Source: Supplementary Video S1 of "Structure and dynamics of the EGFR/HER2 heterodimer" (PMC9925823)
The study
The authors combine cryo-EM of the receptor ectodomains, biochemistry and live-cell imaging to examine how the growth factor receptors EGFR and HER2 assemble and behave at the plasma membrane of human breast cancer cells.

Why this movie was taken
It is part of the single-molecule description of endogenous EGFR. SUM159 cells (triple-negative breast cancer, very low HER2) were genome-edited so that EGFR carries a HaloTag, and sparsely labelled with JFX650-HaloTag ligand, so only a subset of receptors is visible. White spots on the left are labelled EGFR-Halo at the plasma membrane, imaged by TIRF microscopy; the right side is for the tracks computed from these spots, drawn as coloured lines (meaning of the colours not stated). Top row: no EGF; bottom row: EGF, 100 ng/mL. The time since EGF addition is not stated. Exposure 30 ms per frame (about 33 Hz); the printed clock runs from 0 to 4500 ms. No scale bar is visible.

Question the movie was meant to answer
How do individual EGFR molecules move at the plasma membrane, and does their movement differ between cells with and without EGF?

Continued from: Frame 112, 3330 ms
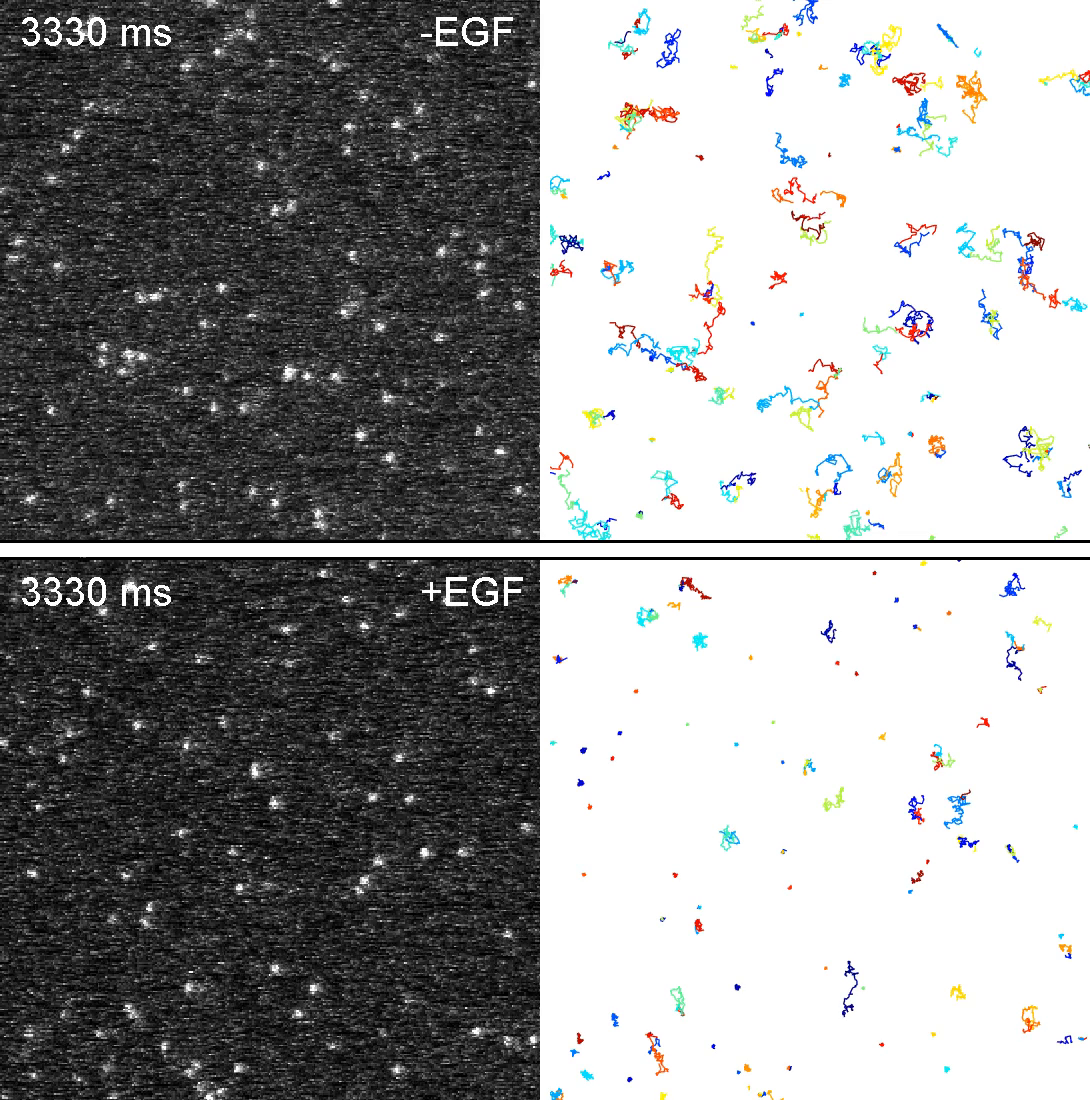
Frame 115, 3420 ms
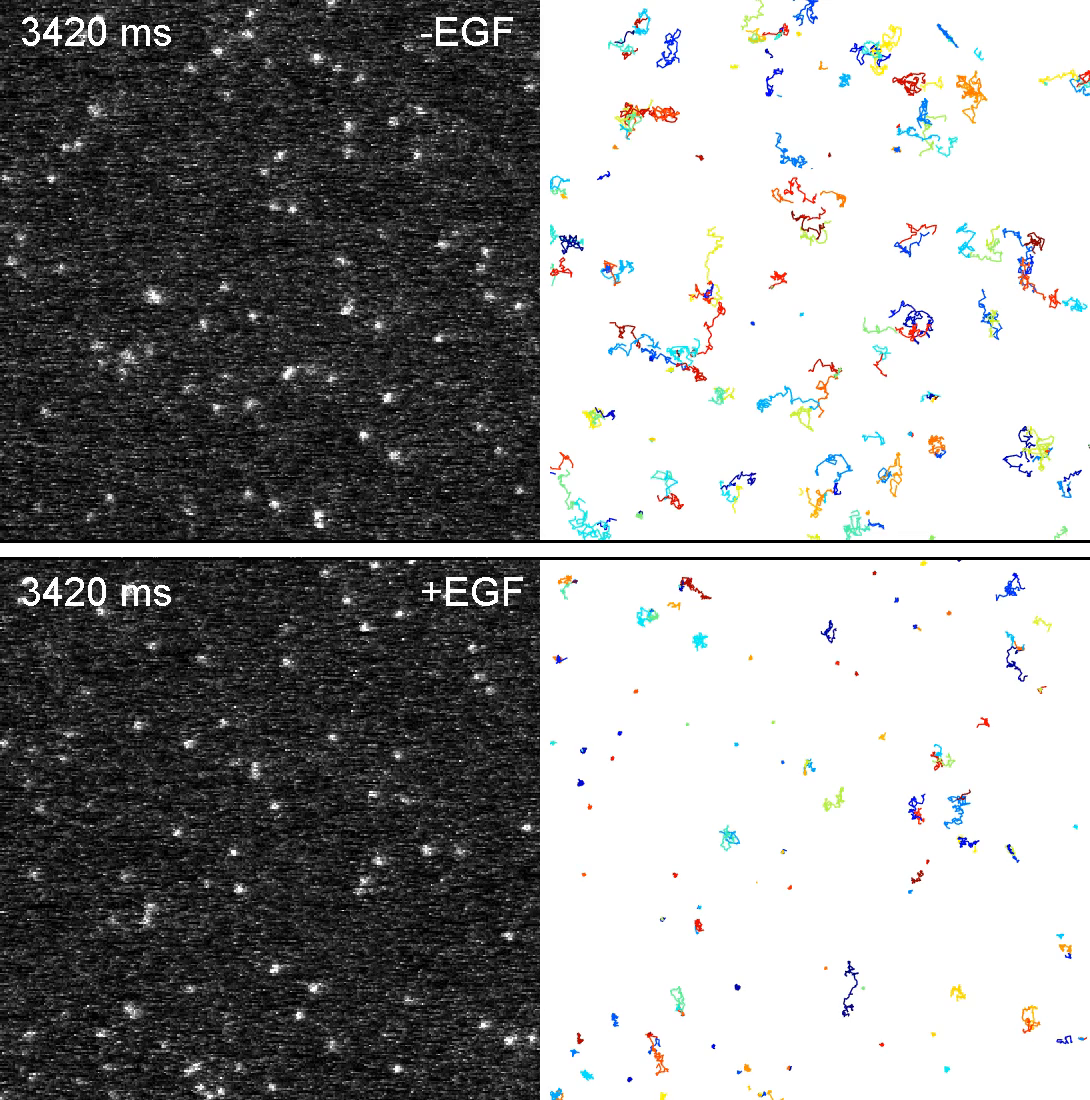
EGFR without EGF continues to diffuse locally, and its movement brings the pair that had been compact at 2760 ms together a second time. Since opening by 2850 ms the two receptors have stayed neighbours; they are separable at 3330 ms, close the gap over the next exposures and form a single brighter spot by 3420 ms. Such a rapid approach is within reach of ordinary diffusion. A repeat meeting is expected of slow neighbours that never moved far apart, but weak pairing or a shared patch of membrane would also favour it, and the merged state has lasted only one exposure. The loose group nearby brightens, spreads and blurs again without dispersing. The bright spot of two immobile receptors stays in place while its faint visitor, separate through 3390 ms, dims.

With EGF, the short row and most isolated receptors hold their positions. One close pair also becomes harder to resolve, but with little displacement, so it shows no clear new association. Mobile receptors add only tiny steps, leaving the contrast between conditions unchanged.

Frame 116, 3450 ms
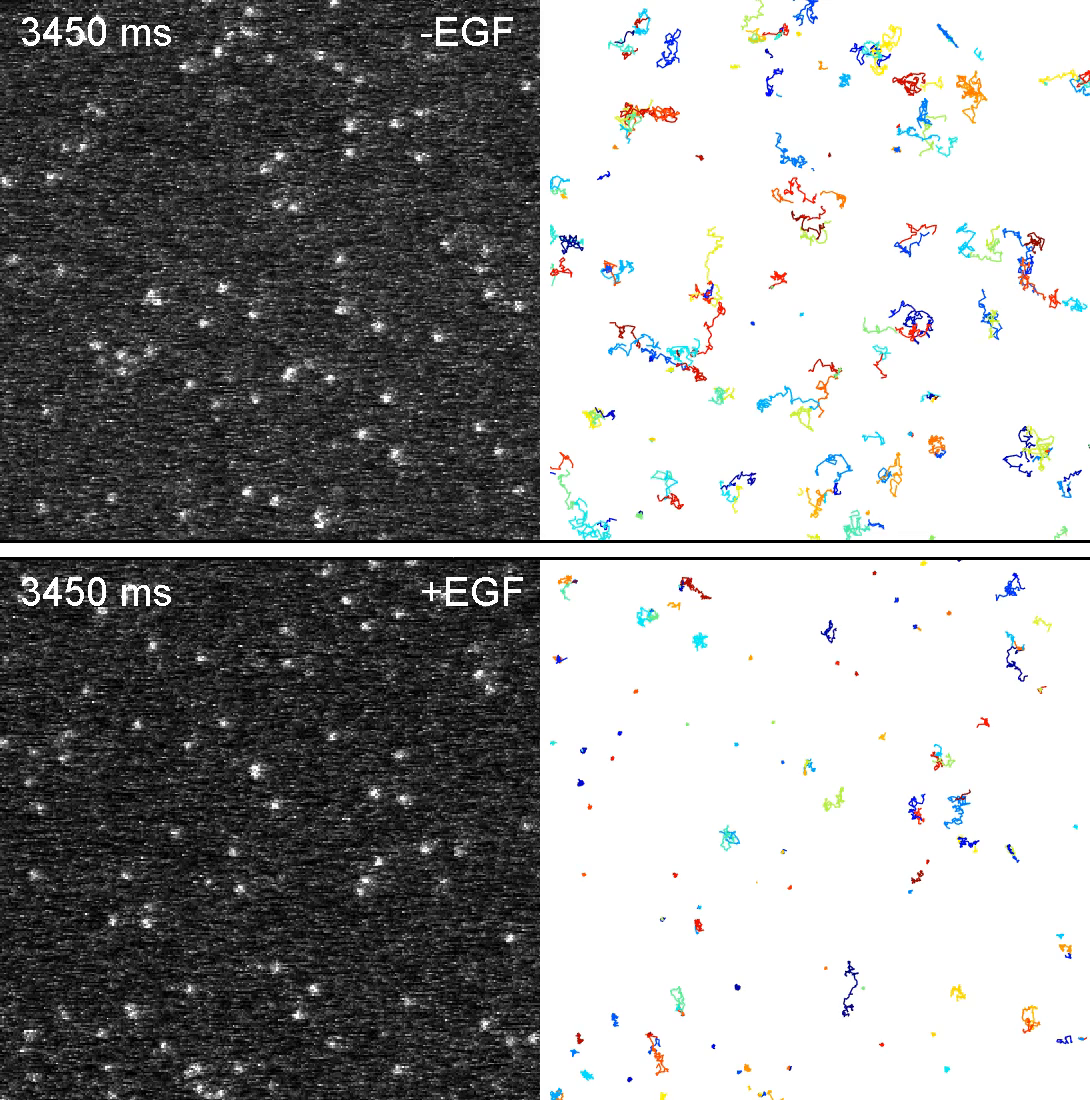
Unstimulated EGFR keeps jostling locally, and the contact made at 3420 ms already looks less secure. Without EGF, that single bright spot is now dimmer and broader, with a hint of two lobes, as expected if two receptors remain side by side rather than locked together. One noisy exposure cannot exclude a pair that is still bound. The loose group nearby sharpens again from a blurred patch into about four distinguishable receptors, so its members still share a small area of membrane without visible fusion. The long-lived bright spot holds its place, with a faint neighbour still beside it.

With EGF, most receptors remain restrained and their tracks barely change. One close pair now looks like a single brighter spot without appreciable travel, so noise or slight wobble explains it as well as new pairing. Another receptor dims sharply where it sat, more likely dye blinking or bleaching than uptake within 30 ms.

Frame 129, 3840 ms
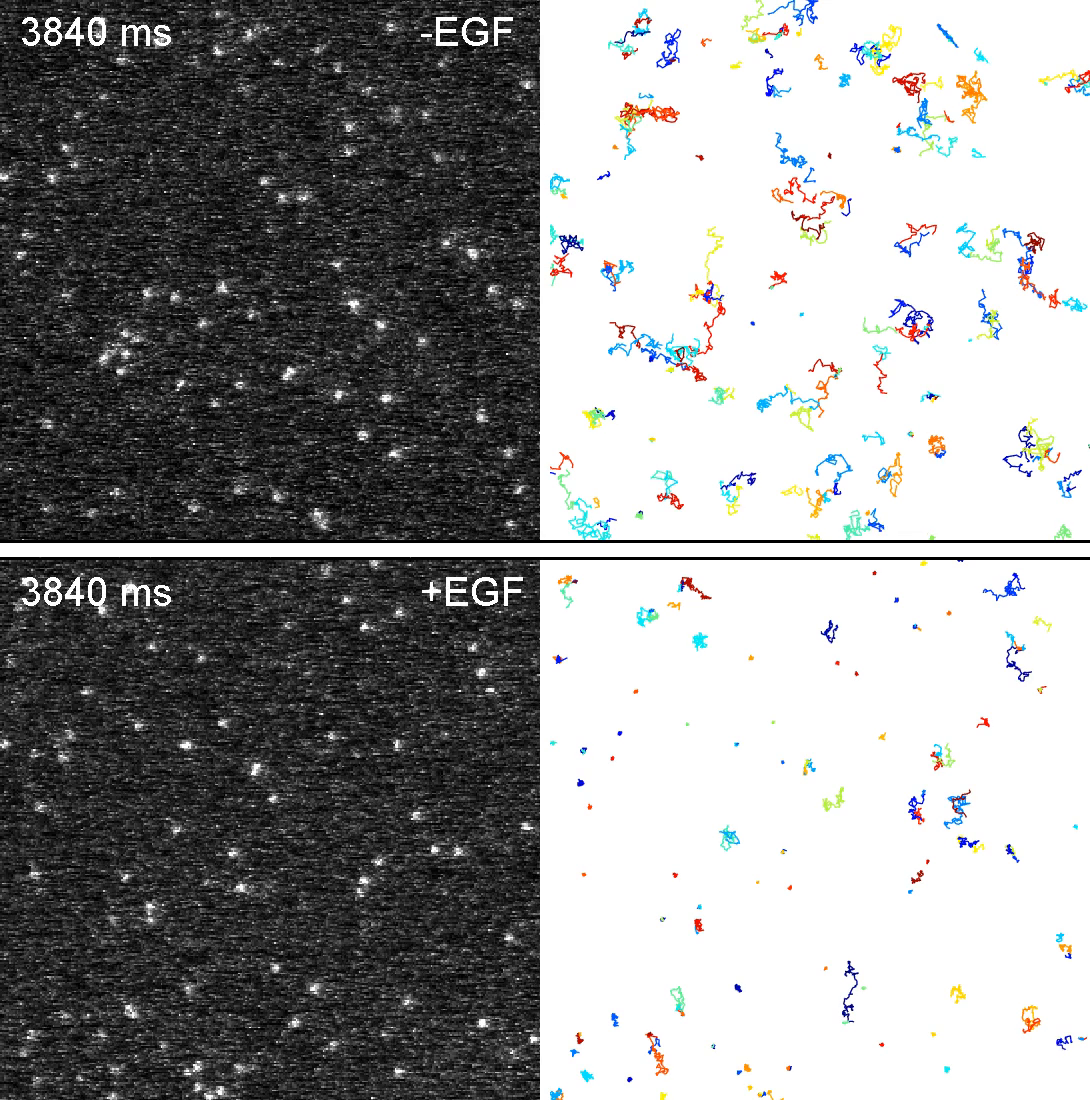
Unstimulated EGFR continues to diffuse, and the contact that formed at 3420 ms now comes apart. Without EGF, its bright spot stays compact through 3570 ms, but by 3660 ms two receptors lie clearly side by side, and they remain apart through 3840 ms. The encounter therefore lasted roughly 150–240 ms, compatible with a weak, short-lived ligand-free pair or simply with two receptors lingering in the same patch of membrane. The loose group nearby tightens around 3660 ms and again around 3780 ms, then stretches into several distinguishable receptors, still without dispersing. Elsewhere, a few paths gain short outward runs in unrelated directions, while the long-lived bright spot holds its place.

With EGF, the short row and most dot-like tracks remain fixed, so their restraint now approaches 4 s. One mobile receptor leaves its tangle along a short sideways branch, and others add small steps, leaving the mobile minority intact.

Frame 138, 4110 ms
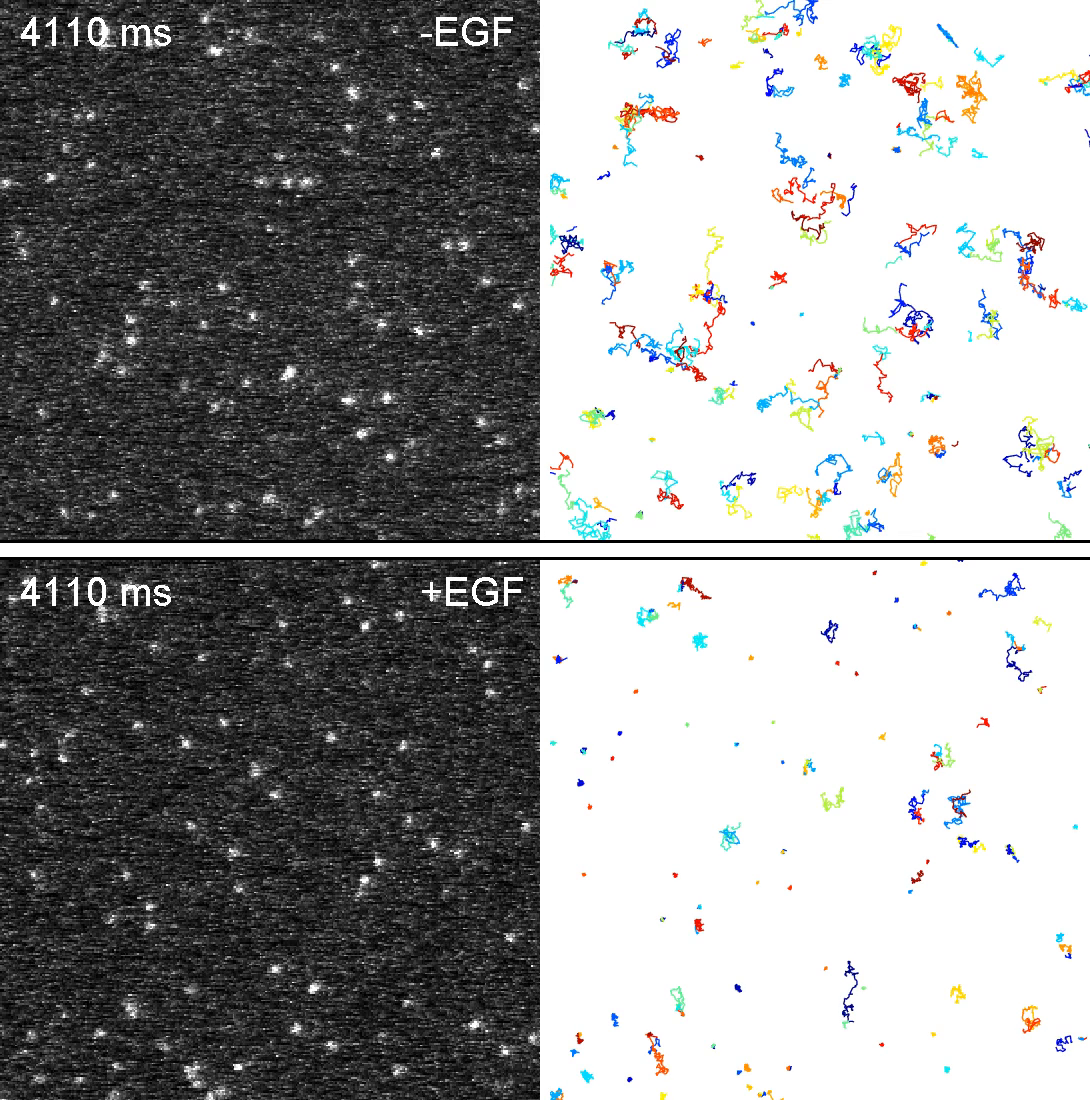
Unstimulated EGFR keeps diffusing, and close neighbours again mingle without lasting visible fusion. Three receptors, two of them side by side with a third just off the line at 3840 ms, shuffle into a nearly even row that is still resolvable at 4110 ms. Ordinary diffusion is enough to bring them this close. The loose group crowds into a bright clump around 3900 ms, then thins from about five labelled receptors to three or four, mostly dimmer, as expected if its members meet and part rather than form one stable complex. The bright spot of two immobile receptors still holds its place, as a shared trap would. Elsewhere, one receptor turns a short track into a curved run across open membrane, and another adds a branch away from its tangle, so mobility has not run down.

With EGF, most receptors remain fixed beyond 4 s. Mobile ones add only small local steps, with no visible general release from whatever restrains the population.

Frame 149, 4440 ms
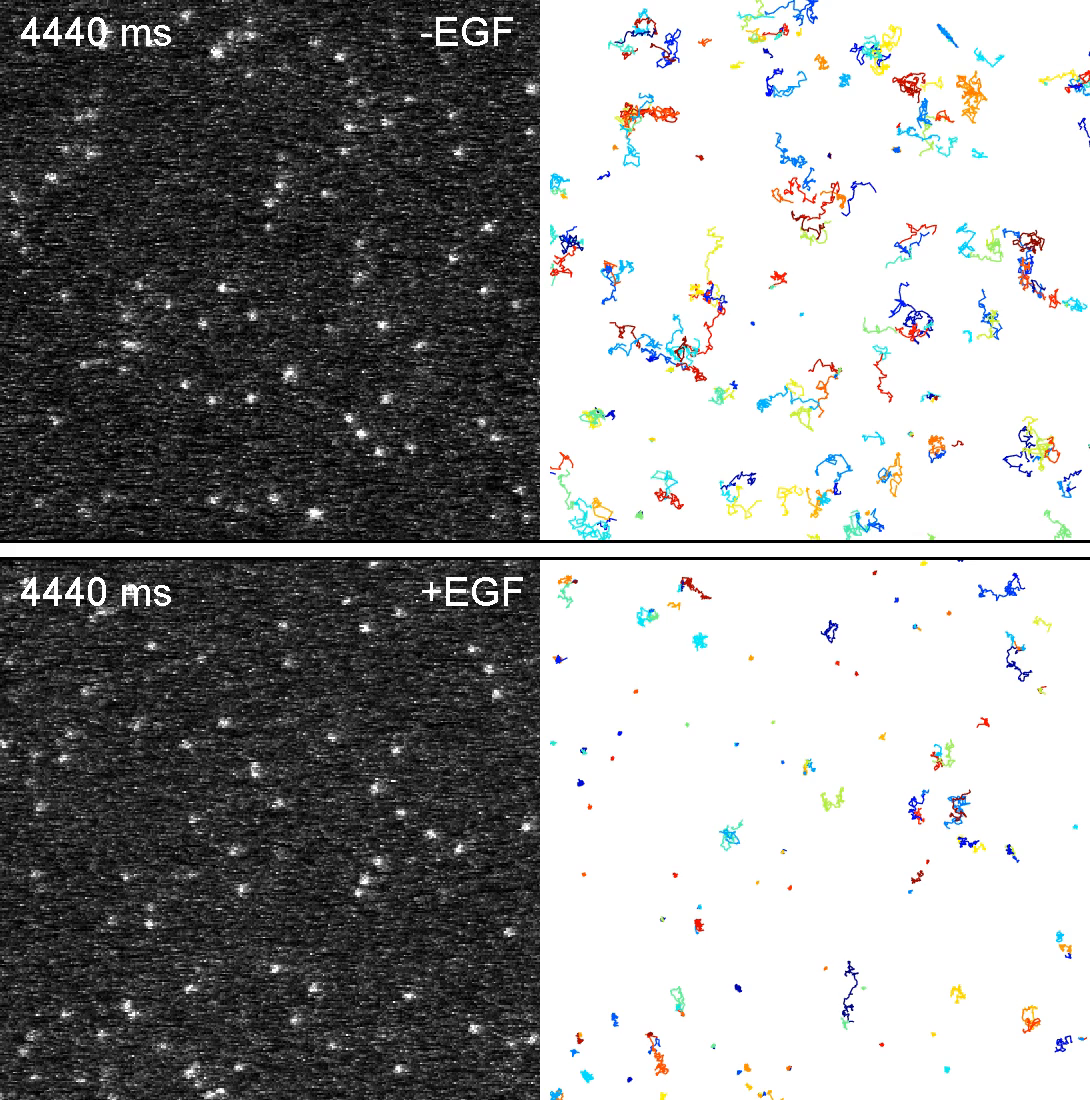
EGFR without EGF is still diffusing after 4.4 s, and the nearly even row of three seen at 4110 ms proves temporary. Its members stay roughly in line until about 4260 ms, then rearrange; by 4440 ms one lies well to the side and the others form a short string across the old line. A nearby track gains an outward run into open membrane, so receptors can leave this crowded patch. What remains of the loose group tightens near 4170 and 4320 ms but keeps reopening, which rules out a rigid complex without separating shared confinement from chance meetings. Near the cell region's lower edge, a close pair separable at 4260 ms looks compact and bright by 4380–4440 ms, too briefly to tell pairing from overlap. The bright spot of two immobile receptors stays fixed.

With EGF, most receptors remain held and the mobile minority adds only tiny steps. EGF exposure thus accompanies lasting restraint, beyond what pairing alone would readily explain, though its molecular anchor remains unseen and only one cell per condition is shown.

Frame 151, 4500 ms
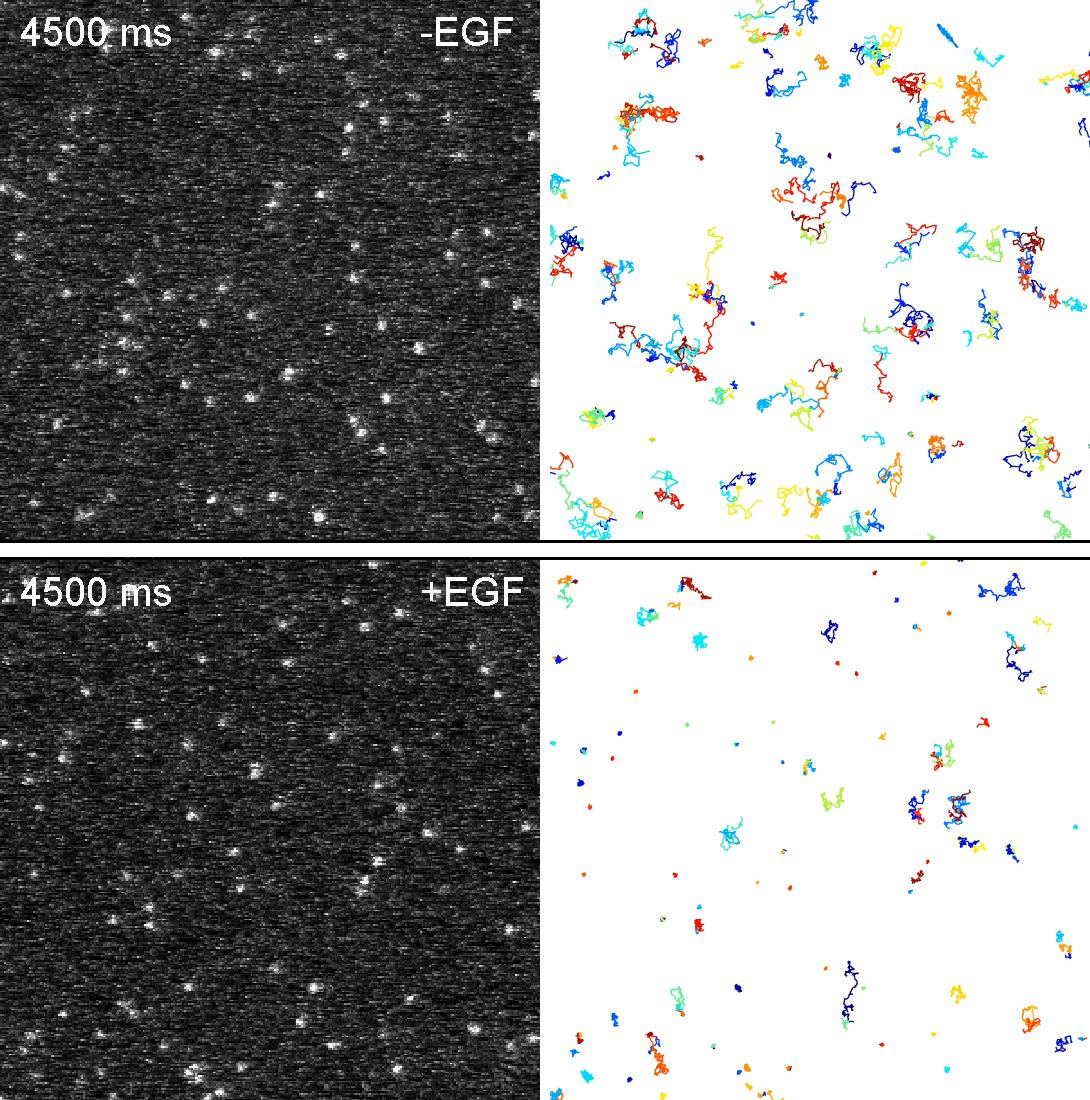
Neither EGFR population visibly changes its behaviour over these last 60 ms, and the tracks barely grow. Without EGF, the loose group spreads again into several dimmer, distinguishable receptors, so it ends the movie as neighbours rather than one fused assembly. The compact spot near the cell region's lower edge stays single, extending that overlap to about 120 ms, still too short to establish pairing. The bright spot of two immobile receptors remains in place.

With EGF, the short row and most isolated receptors end close to where they began. Over 4.5 s, the movie therefore shows mainly diffusing EGFR without ligand and mainly restrained EGFR with it. Of receptors followed for over a second, about one in eight stays fixed throughout without EGF and nearly two in three with it. The unstimulated fixed share also rises, from about 15% to nearly 30%, as a few wanderers come to rest. The mobile minority with EGF diffuses about two and a half times more slowly than mobile receptors without it, so many of these are probably ligand-bound or otherwise loaded rather than simply unliganded. Ligand-driven dimers held in clusters, adaptor complexes or coated pits would probably explain the restraint, but the movie labels none of these and cannot choose among them.

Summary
EGFR drifts within the plasma membrane until binding partners or barriers restrain it. In other work, EGF promotes receptor pairing, kinase activation, adaptor recruitment and capture in coated pits. At 0 ms, labelled receptors are scattered at similar density in both cells. By 210 ms, unstimulated EGFR is mostly wandering, whereas most EGF-treated receptors stay almost in place. Without EGF, paths bend, loop and extend in no common direction, and mean squared displacement grows in proportion to time, as in free diffusion. Different groups of neighbours meet and separate; one pair overlaps twice, near 2550–2760 ms and for 150–240 ms from 3420 ms. Some unstimulated receptors stop: one rests from about 1 s and another settles beside it by 1410 ms, both fixed to the end; a third, fixed since about 0.3 s, moves off near 1.9 s. With EGF, nearly two thirds of long-followed receptors stay fixed throughout, including a short row, and the mobile minority is about two and a half times slower than its unstimulated counterpart. Because this restraint exceeds the modest slowing expected from pairing alone, clustering, cytoskeletal anchoring or pit capture probably contributes.

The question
The movie answers this partly. For these two cells the difference is clear: without EGF, most EGFR molecules diffuse freely and about one in eight stays fixed throughout; with EGF, most are nearly immobile and a minority moves slowly. The contrast appears by 210 ms and persists to 4500 ms. Fixed spots in the TIRF images support the dot-like tracks. The companion movies agree: EGFR in SK-BR-3 cells is also held with EGF, though less completely, while HER2 in SUM159 cells stays mostly mobile, so EGF does not simply stiffen the membrane. One cell per condition, no scale bar and unknown time since EGF prevent physical diffusion rates, variability or onset. Dimerization and the cause of restraint are not shown.

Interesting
Without EGF, a few receptors stop for seconds and one long-fixed receptor moves off, and the fixed share rises from about 15% to nearly 30%. The stops and the release are fairly certain; the rise is from one cell and absent from two other unstimulated movies. The best example holds two receptors about one spot width apart, too far for a dimer, which suggests a shared trap. Labelling clathrin AP2 and actin together with EGFR would test this.

Without EGF, one diagonal path is retraced until it is about six times longer than wide, more elongated than nearly all simulated random walks. An actin fibre or membrane fold may confine that receptor to a channel. Confidence is moderate, since it was picked out among many tracks; a sideways strip is weaker, being several receptors' paths overlaid. Imaging actin and membrane together and disrupting actin would help.

With EGF, the mobile minority is slower than mobile receptors without it. In other cells mobile ligand-bound EGFR also diffuses more slowly than total EGFR (PMC10170156), so these may be bound dimers not yet captured rather than unliganded receptors. The slowing is clear here, its cause is not. Fluorescent EGF, dimer-interface mutants and a kinase inhibitor would test this.

